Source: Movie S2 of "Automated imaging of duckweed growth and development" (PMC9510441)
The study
The authors set up an automated time-lapse method for duckweeds in 12-well plates, using a macro microscope with motorized stage and focus, and measure thallus area from the images with PlantCV. As a proof of concept they compare plants on semi-solid medium with and without sucrose.

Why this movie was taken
It follows one Lemna minor 9253 colony in one well on Hoagland's medium with 0.7% agarose. From the text and file order this is the well without added sucrose (the companion movie has 0.5% sucrose); no label in the frames confirms this. Single panel, reflected-light colour image from above; no stain or fluorescent marker, so colours are the natural ones. Semi-solid medium was used to limit plant movement. Apart from ambient room light, the plate was lit only during autofocus and acquisition. One image per hour for 67 h (68 frames); no clock is printed. Scale bar 5 mm.

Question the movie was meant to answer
How do the thallus area and shape of a duckweed colony on this medium change, if at all, over about three days?

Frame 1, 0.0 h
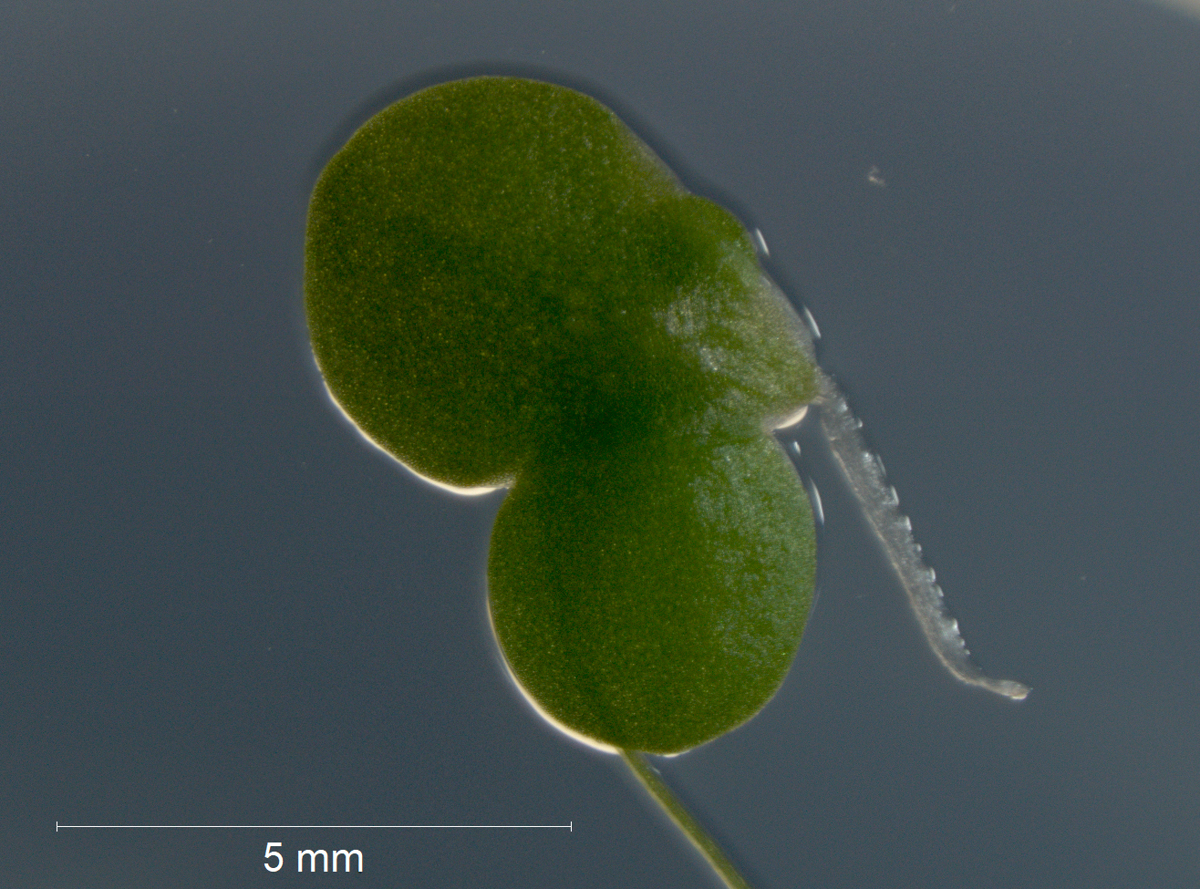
This is a small clonal colony of *Lemna minor*, whose body is reduced to flat fronds, each normally bearing a single root. Meristems in two pouches near the base of a frond produce daughters, which stay joined by a short stipe before separating. A daughter's area increases through cell division and then, mainly, turgor-driven cell expansion; a mature frond enlarges little, so colony growth depends on young fronds emerging and expanding.

Here two broad, rounded fronds, roughly 3 to 4 mm across, join a small green lobe that is probably a third, young frond mostly hidden beneath the upper one. The darkest tissue lies where the two large fronds meet and again beside the lobe, where fronds probably overlap and the pouches should be. The upper frond narrows to a pale, pointed base between these two sites, which makes it the likelier mother, though parentage is unclear from above. The fronds look turgid and rich in chlorophyll, without obvious yellowing. One green root emerges from beneath the lower frond, while a colourless strand running out from the upper frond's pale base is probably an old or dying root.

The experiment asks whether this colony can expand or bud over three days on mineral medium, apparently without sucrose. Given only room light and brief imaging illumination, photosynthesis may supply little carbon, so growth could depend on reserves. This single frame sets the starting area and cannot show whether growth is under way.

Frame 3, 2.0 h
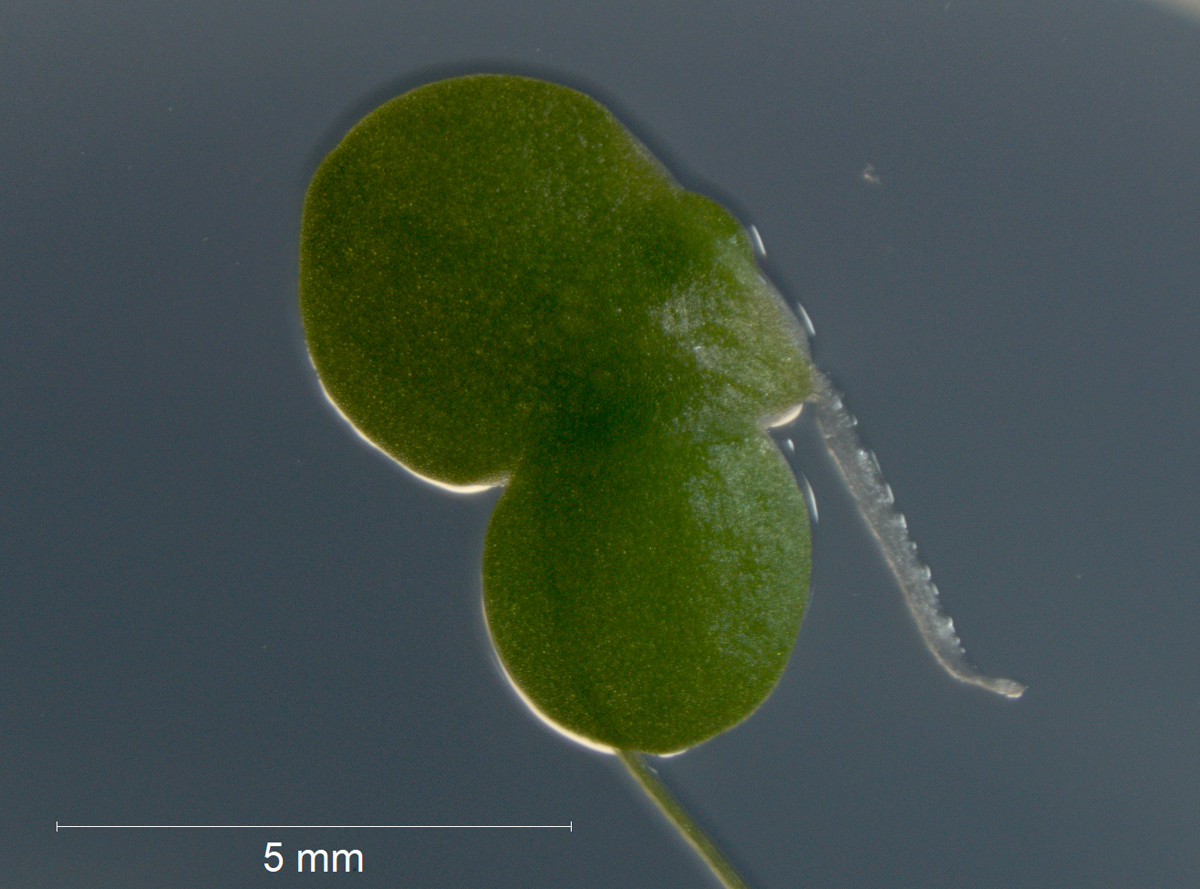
The colony hardly changes in these two hours, but its young parts may already be creeping. Against the upper frond's own surface pattern, the lower frond moves outward by about 0.014 mm and the small lobe by a similar or smaller amount. Plant and a nearby speck on the agar shift together by far more than this, which is a shift of the field. The upper frond keeps its outline and no new frond emerges. Movements this small could still be the plant settling onto the agar.

In other work, well-lit *Lemna minor* can grow at about 0.4 per day (PMC8697765), a doubling in two days or less. At a two- to three-day doubling, area would rise 2 to 3% in two hours; here it rises by well under 1%. Cell division in the hidden meristems would add no visible area until a daughter emerges. The fronds stay green and their margins do not shrink or curl, so there is no visible sign of water loss or chlorophyll breakdown after plating.

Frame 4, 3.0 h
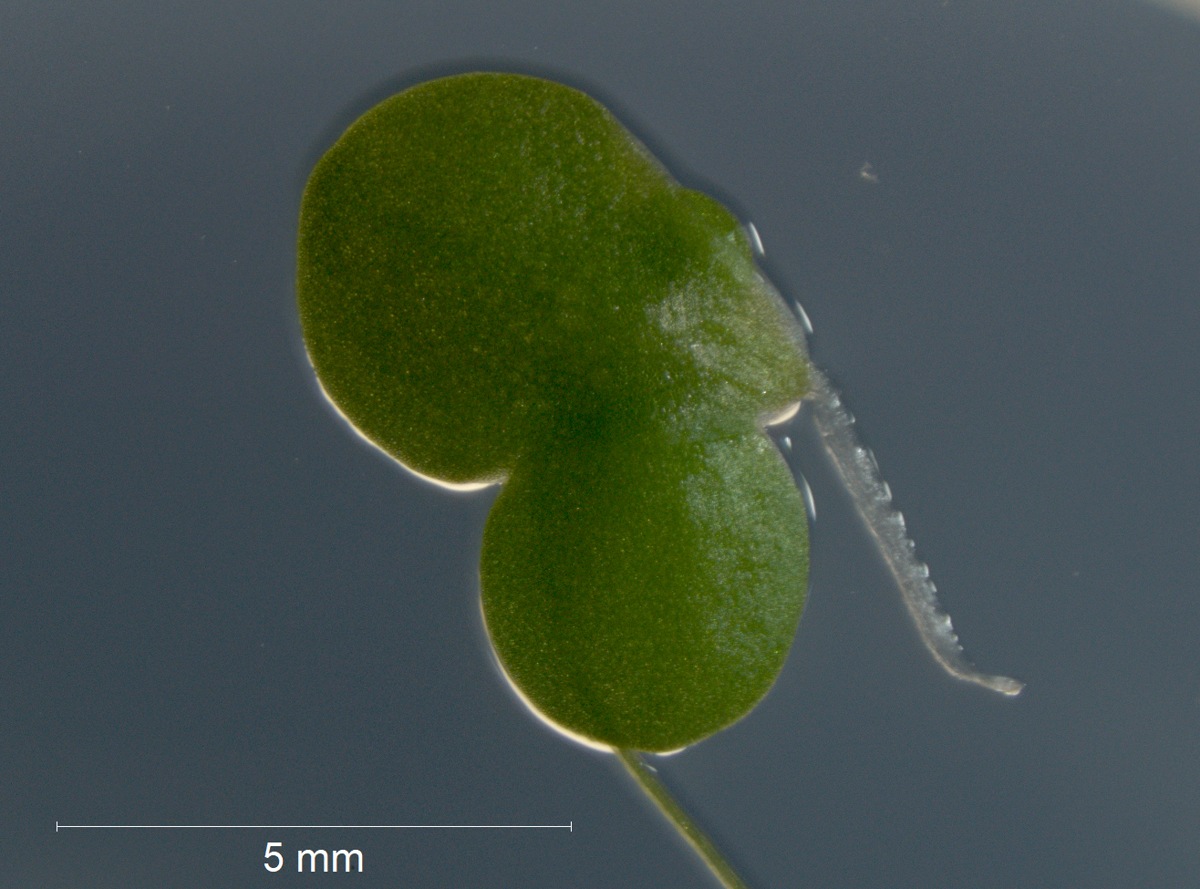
The colony shows no budding in this third hour, and its slow creep merely continues. The lower frond moves outward by another 0.006 mm and the small lobe by about 0.005 mm relative to the upper frond, in the same directions as before. The steady direction fits slow growth in young tissue, but settling on the agar is not excluded. Visible area changes by no more than about 0.1%, against roughly 1% at a two- to three-day doubling.

The colourless strand running from the upper frond's pale base keeps its length and bend, which fits an old or dead root but does not prove it, since a living root could also grow little in an hour. The green root runs out of view, so elongation at its tip cannot be judged. The fronds stay green with smooth margins, so they probably remain hydrated, and their photosynthetic tissue shows no visible decline.

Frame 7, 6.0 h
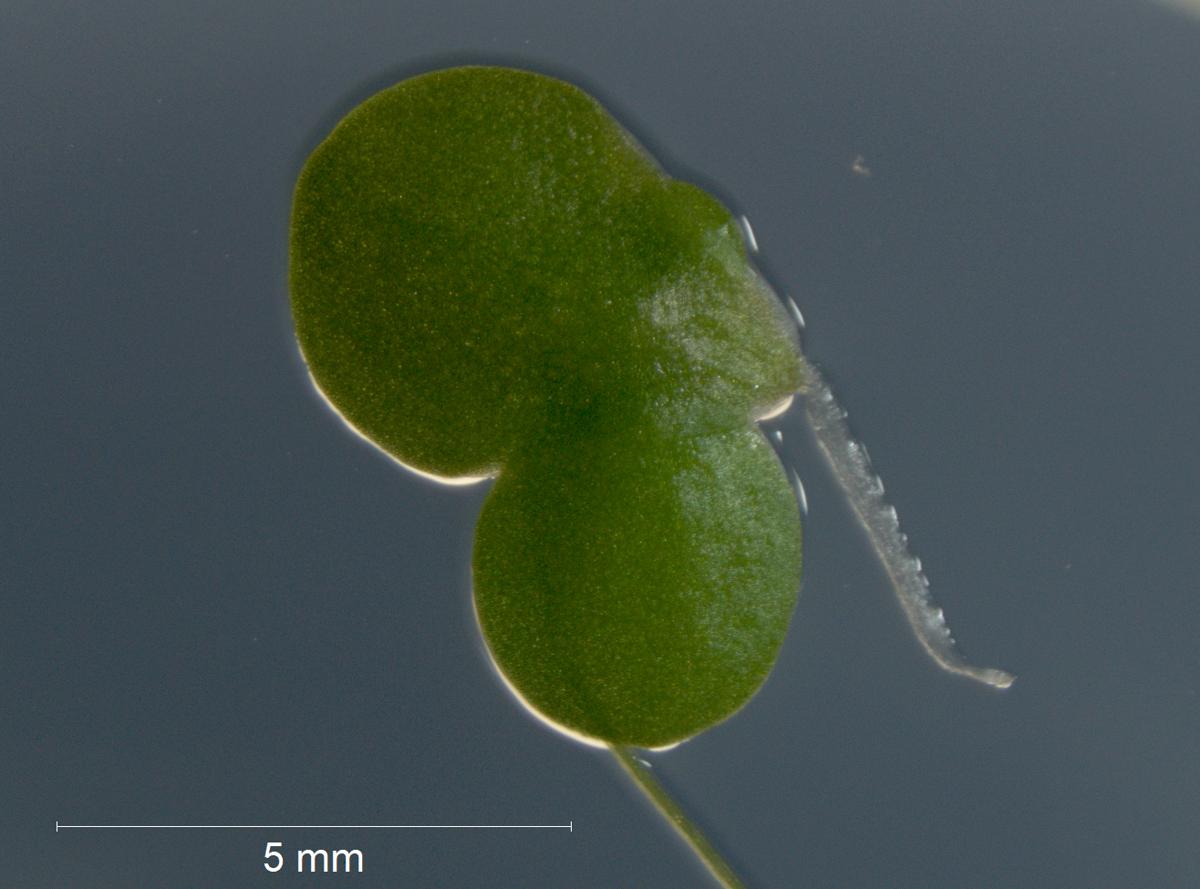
The colony is growing very slowly rather than standing still, with both of its young parts edging outward. Since the start, the lower frond has moved about 0.03 mm away from the upper frond, and the small lobe has pushed out by 0.025 to 0.03 mm on the other side of the pale base. The two move in different directions while the upper frond keeps its outline, which is hard to explain by one shift of the whole plant. Visible area rises only about 0.3 to 0.4% in these three hours, against 3 to 4% at a two- to three-day doubling.

The small lobe, where a young frond would be expected to enlarge, is therefore probably already expanding, though no new daughter has appeared. The large fronds are probably near their final size, while low light may be limiting carbon for new growth; the frames cannot separate these causes. The fronds remain green with full, smooth margins, so the slow pace comes without visible wilting or bleaching.

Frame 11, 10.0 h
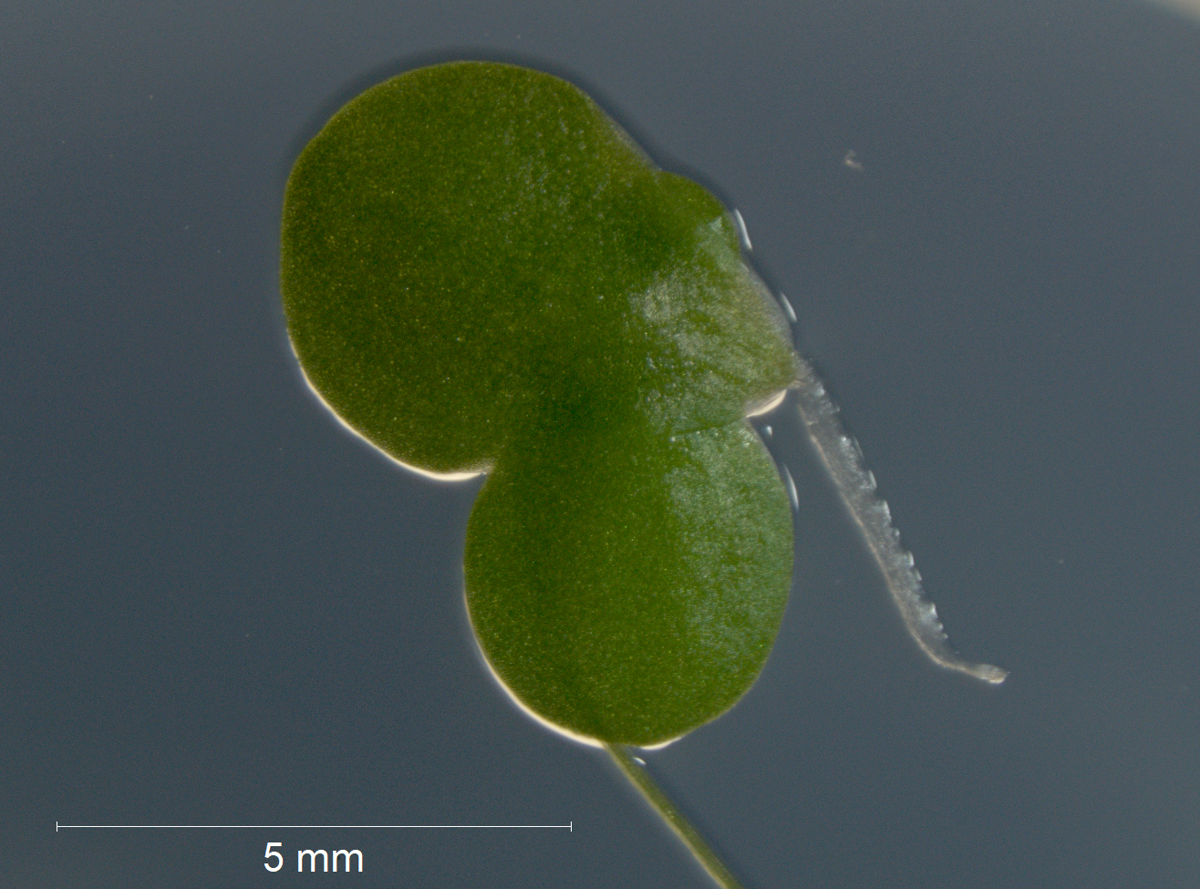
The lower frond keeps sliding out from under the upper frond, while the small lobe advances on the other side of the pale base. The edge where the lower frond meets this base sharpens but stays fixed to the upper frond, and the lower frond's surface pattern moves out past it by about 0.025 mm in four hours. That edge is probably the lip of a pouch or the margin of the overlying frond. The lower frond's width is unchanged. Doubling in two to three days would add about 2 to 3% to length and width in this time; the colony gains only about 0.6% in area.

One possibility is that the stipe or hidden frond base is lengthening and easing the lower frond outward. Passive settling is less likely, because the small lobe also advances about 0.025 mm in another direction and the colourless strand hardly moves against the upper frond. No new daughter has emerged, and both large fronds remain green and turgid, so the slow growth goes on without visible stress.

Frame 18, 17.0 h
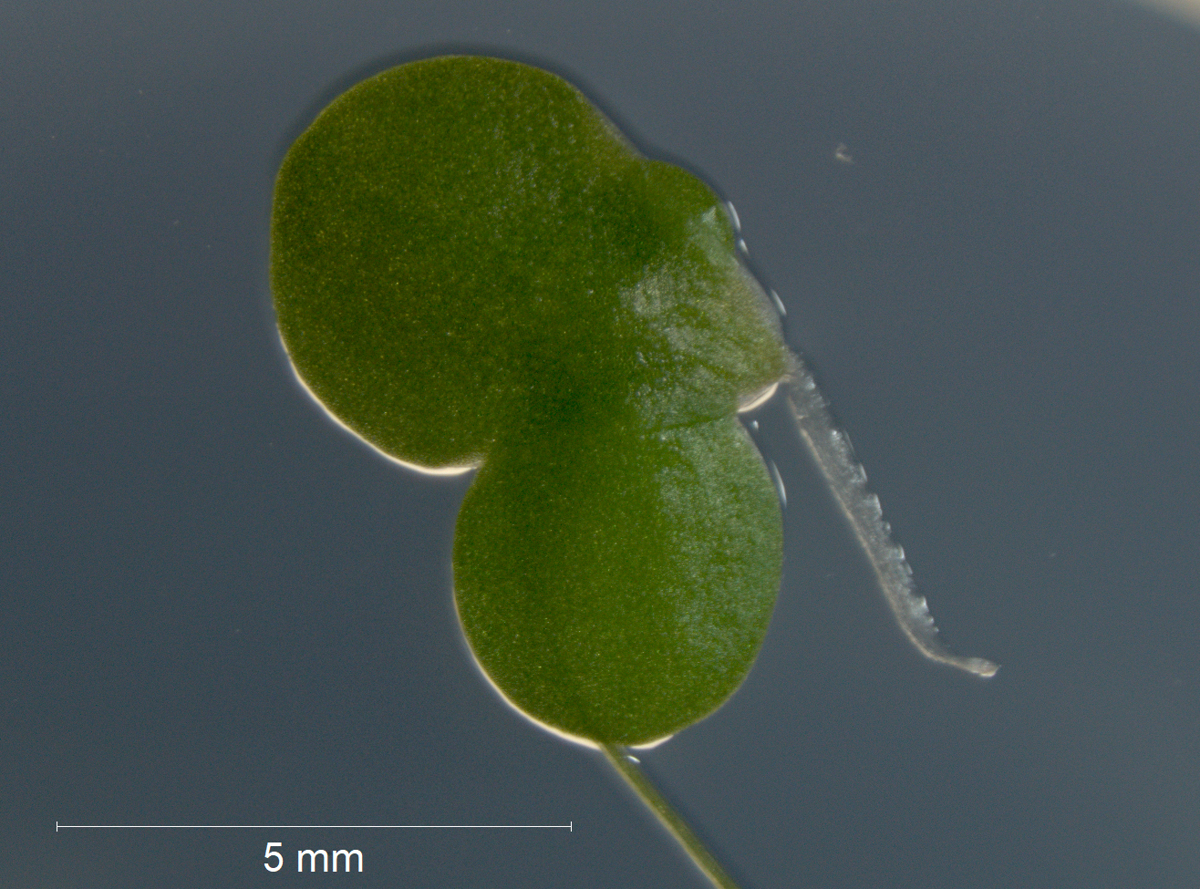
Both young parts of the colony keep growing outward at a slow, steady pace. In seven hours the lower frond advances about 0.05 mm away from the upper frond, and the small lobe pushes out by a similar 0.05 mm on the other side of the pale base. The upper frond keeps its outline and the colourless strand hardly moves, so one settling movement of the plant would not explain two parts going in different directions.

The exposed part of the lower frond lengthens by about 1.5%, but its surface pattern stretches by only about 0.1% and travels as one piece. The blade itself is therefore hardly expanding; elongation of its stipe or hidden base is probably pushing it out from under its neighbour, although sliding remains possible. It also begins to swing slightly, by about 0.4 degrees. The small lobe probably enlarges by turgor-driven cell expansion. Visible area rises about 0.9%, against 7 to 11% at a two- to three-day doubling, so growth remains slow, perhaps carbon-limited. No new daughter appears, and the fronds remain green and turgid.

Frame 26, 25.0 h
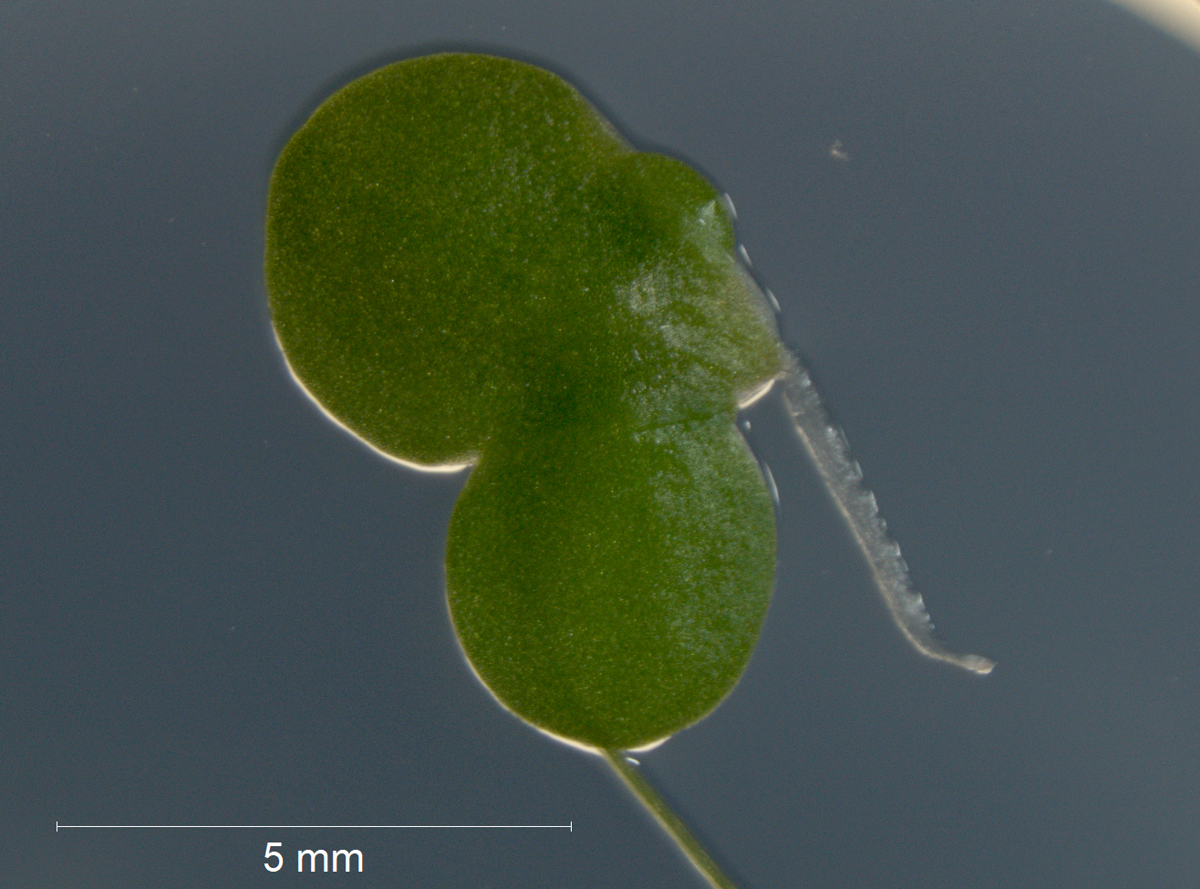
The lower frond and the small lobe both keep moving outward, and their persistence strengthens the case for slow growth. In eight hours the lower frond advances about 0.06 mm, gradually and without a jump, and the small lobe pushes out by nearly the same amount, 0.055 mm, while the upper frond keeps its outline. Both hold roughly the pace of the previous hours.

The exposed part of the lower frond is roughly 1.7% longer but no wider, and its blade moves as one rigid piece, swinging by another 0.7 degrees so that the flank beside the pale base travels farthest. Cells in its hidden base or stipe are probably elongating under turgor, displacing a nearly full-sized blade; the swing suggests an uneven push, for example from hidden young tissue on that side. Passive sliding is less likely but not excluded.

The small lobe's rounded margin now stands out more clearly beside the upper frond, as expected of an expanding daughter. Visible area rises about 1%, against 8 to 12% at a two- to three-day doubling, and the fronds stay green and turgid, so the colony still sustains some expansion despite little light.

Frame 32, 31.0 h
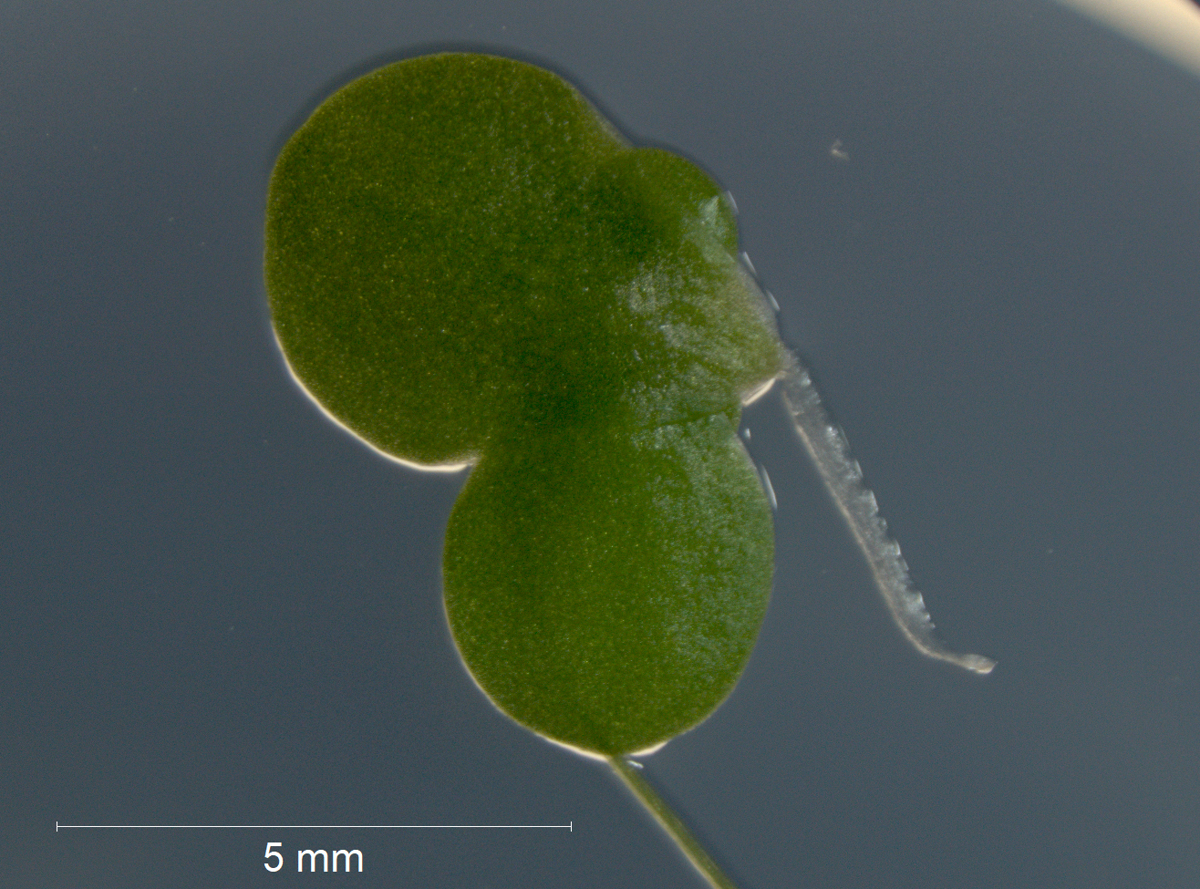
A new piece of tissue is emerging between the upper frond's pale base and the lower frond, while both older growth sites stay active. A narrow green margin now shows in the notch there and moves out by about 0.05 mm in six hours. It may be the next daughter in that pouch, though an uncovered pouch edge could look the same at this size.

The lower frond advances by about 0.055 to 0.06 mm, its fastest pace so far, and swings another 0.6 degrees away from the new margin with little or no widening. Its edge passes over the green root, which stays nearly in place. The blade still moves as one piece, which fits elongation of its stipe or hidden base, or a push from tissue emerging beside it, although sliding cannot be excluded.

The small lobe protrudes another 0.04 mm past the upper frond, which keeps its outline. The upper frond is therefore probably the mother, with a daughter on each side of her pale, pointed base. She adds almost no visible area, as expected of mature tissue, so whole-colony growth stays slow, about 0.8%, while the daughters may draw on her reserves.

